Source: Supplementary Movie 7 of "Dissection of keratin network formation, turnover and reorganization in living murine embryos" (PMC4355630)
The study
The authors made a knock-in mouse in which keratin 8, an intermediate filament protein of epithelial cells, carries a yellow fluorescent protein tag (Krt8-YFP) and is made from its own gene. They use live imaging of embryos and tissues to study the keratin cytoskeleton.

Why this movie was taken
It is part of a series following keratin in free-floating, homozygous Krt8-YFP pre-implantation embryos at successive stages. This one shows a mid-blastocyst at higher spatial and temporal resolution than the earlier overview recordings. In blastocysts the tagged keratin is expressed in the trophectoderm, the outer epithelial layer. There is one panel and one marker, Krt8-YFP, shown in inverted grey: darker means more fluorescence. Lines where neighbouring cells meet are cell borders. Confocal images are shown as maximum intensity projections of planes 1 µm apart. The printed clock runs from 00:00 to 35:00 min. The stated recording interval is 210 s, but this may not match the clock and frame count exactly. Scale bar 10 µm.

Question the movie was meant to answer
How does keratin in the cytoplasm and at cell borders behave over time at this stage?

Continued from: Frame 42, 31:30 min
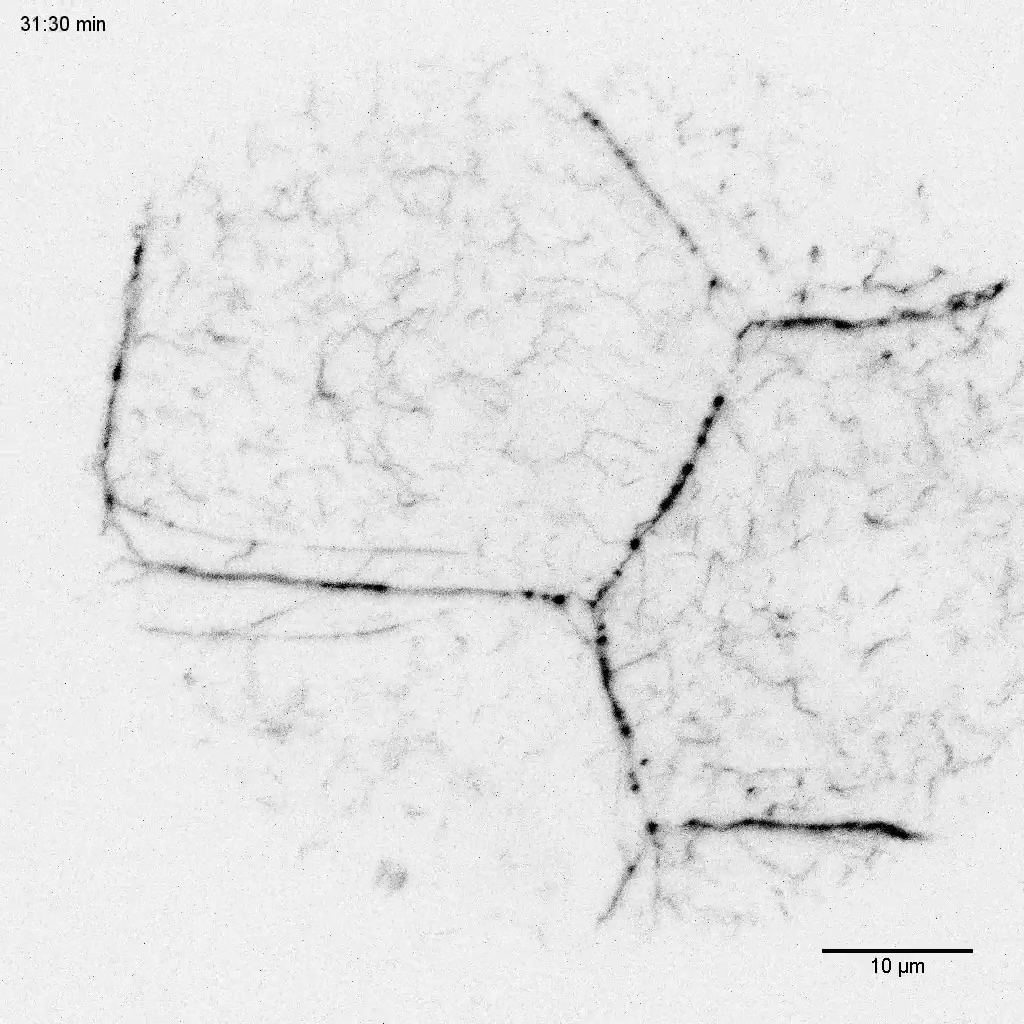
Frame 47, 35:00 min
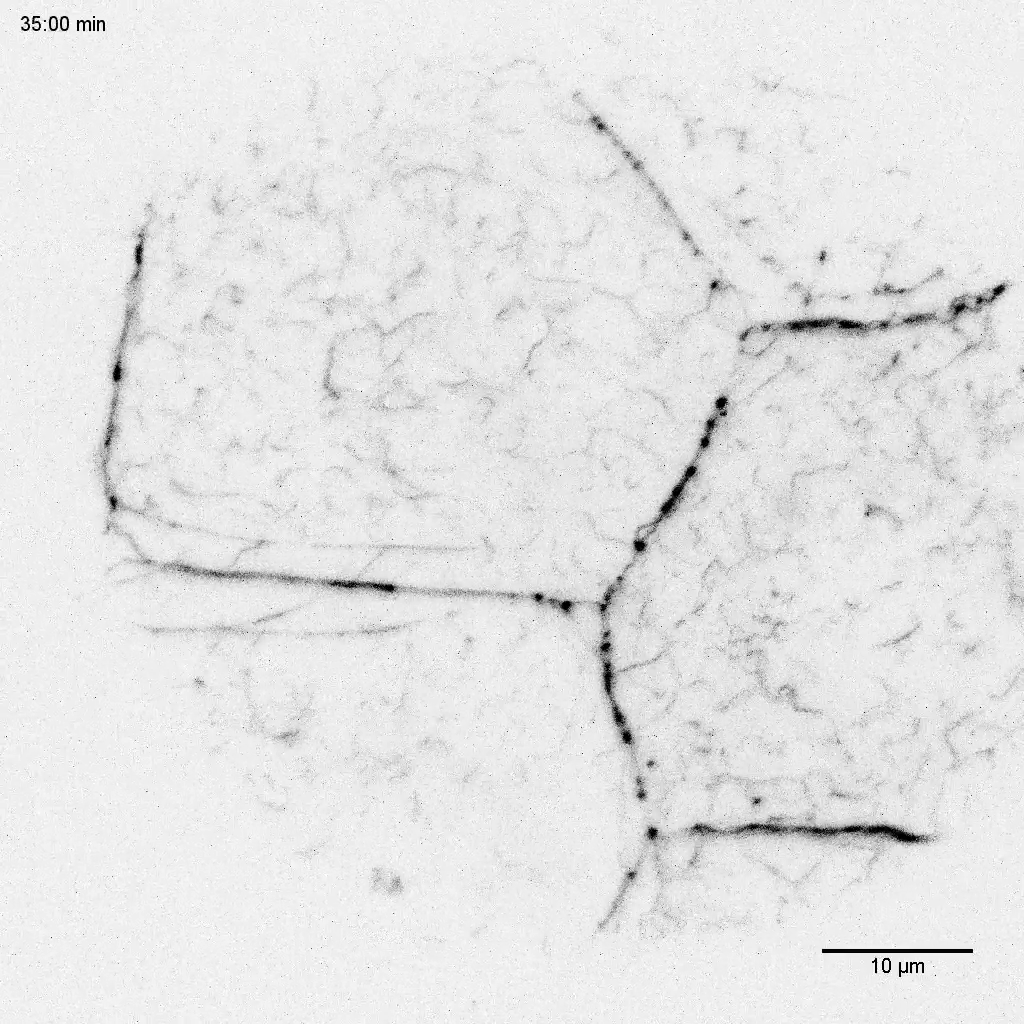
By the end of the recording, the trophectoderm still holds its border keratin in the order it had at the start, while most of its cytoplasmic mesh has been rearranged. The three-cell corner between the longest, oblique and lower short borders moves about 0.6 µm toward the right-hand cell, yet the leftmost border barely moves. Uniform drift cannot explain this; local cell-shape change or rolling could. The two dots beside that corner on the longest border close further, to about 1.8 µm, and the loop on the oblique border remains.

The short, dense piece in the right-hand cell is now a dot with a thin curved tail, again suggesting one flexible filament that folds or tilts. A nearby straight rod and the kinked deep fragment persist, the latter probably coiled, so not every free filament is lost within 3.5 minutes. Just beside the kinked fragment, two dense dots have given way to a scatter of short pieces, which could be filament breakage or parts of one folded filament crossing the imaged planes.

The rooted strand keeps its base and the flanking strands remain, but the corner-spanning strand is now barely visible, so its long-term stability is less certain than I implied. Overall, stable junctional keratin coexists with a mobile mesh; the movie cannot reveal subunit exchange within the dots.

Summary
The trophectoderm seals the blastocyst and bears its fluid pressure; keratin filaments anchored at cell junctions probably help it resist stretching. From 00:00, keratin 8 is dense along borders as dots and rods, with a loose mesh of short, wavy filaments inside each cell. Across 35 min, the border dots keep their order while travelling roughly 2.5–5.5 µm, partly through embryo drift or rolling and partly by sliding along the longest border. One border dot gains a small companion by 17:30, and a strand loops out from the oblique border after 24:30. Most interior filaments bend, move or cannot be followed for long. In the right-hand cell, a hooked filament is nearly straight by 10:30, faint at 14:00 and curved by 17:30. A strand rooted on the lower short border keeps its base throughout, while its tip appears to meet first one deeper filament, then the hooked one, then the first again at 21:00, and is separate by 24:30; overlap in projection is possible. Strands flanking the longest border also last, and the lower one's two parts become continuous by 21:00; the corner-spanning strand was barely visible at 35:00. Keratin thus forms long-lived junctional structures, a partly tethered intermediate group and a mobile mesh.

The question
The movie answers partly. It clearly shows that the pattern of border keratin outlasts the arrangement of cytoplasmic keratin: the oblique border's dot series is recognisable at 00:00, 10:30, 17:30, 24:30 and 35:00, while the left-hand cell's mesh differs among most of those frames. Junction-associated strands are more persistent than most free filaments, although some free filaments also last several minutes. In the same study's late-blastocyst recording, the cytoplasmic network is far more stable, so mobility belongs to the early, sparse mesh. The faint mesh between 10:30 and 17:30 reflects image compression, not keratin loss. The movie does not show whether filaments assemble, dissolve, flow or leave the imaged depth, because sampling is 3.5 min and planes are projected. Nor can it show whether subunits exchange within stable-looking dots, or prove that cytoplasmic filaments join the borders. A stable dot need not hold the same molecules: comparatively high turnover of desmosomal keratin has been reported in mouse embryos (PMC7010626). Photobleaching recovery or photoconversion in these same dots would be needed.

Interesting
1. Two border dots beside the central three-cell corner, on the longest border, approach from about 3 to 2 µm, mostly after 17:30, while the keratin-thin stretch beyond them lengthens from about 9 to 10 µm and the whole border stays near 33 µm. This qualifies my earlier emphasis on fixed spacing: anchored sites may slide, or the membrane between them may contract. In cultured keratinocytes, merging of the keratin bundles between desmosomes brings the desmosomes closer together (PMC7010626). The approach is fairly certain, its cause is not. Imaging Krt8-YFP with desmoplakin and membrane markers, with and without myosin inhibition, would test this.

2. Long strands run parallel to the longest border in both adjoining cells. Beside the upper right border there is only a beaded, interrupted row, and none is clear beside the lower short border. They could be tension-aligned bundles or precursors of border keratin. The pattern is clear; function is a guess. The lower strand's left part nears the border by about 1 µm, but rolling could cause that; its end does not follow the border's keratin lengthwise, so it is not rigidly attached. Laser cutting and unprojected stacks would help.

3. Keratin stays sparse near the oblique border's upper three-cell corner throughout. Desmosomes may be excluded there; confidence is moderate. In stretched epithelia, keratin is depleted at three-cell junctions before it bundles (PMC13558057), so tension is another possibility. Super-resolution imaging with desmosomal and tricellular-junction markers could test it.

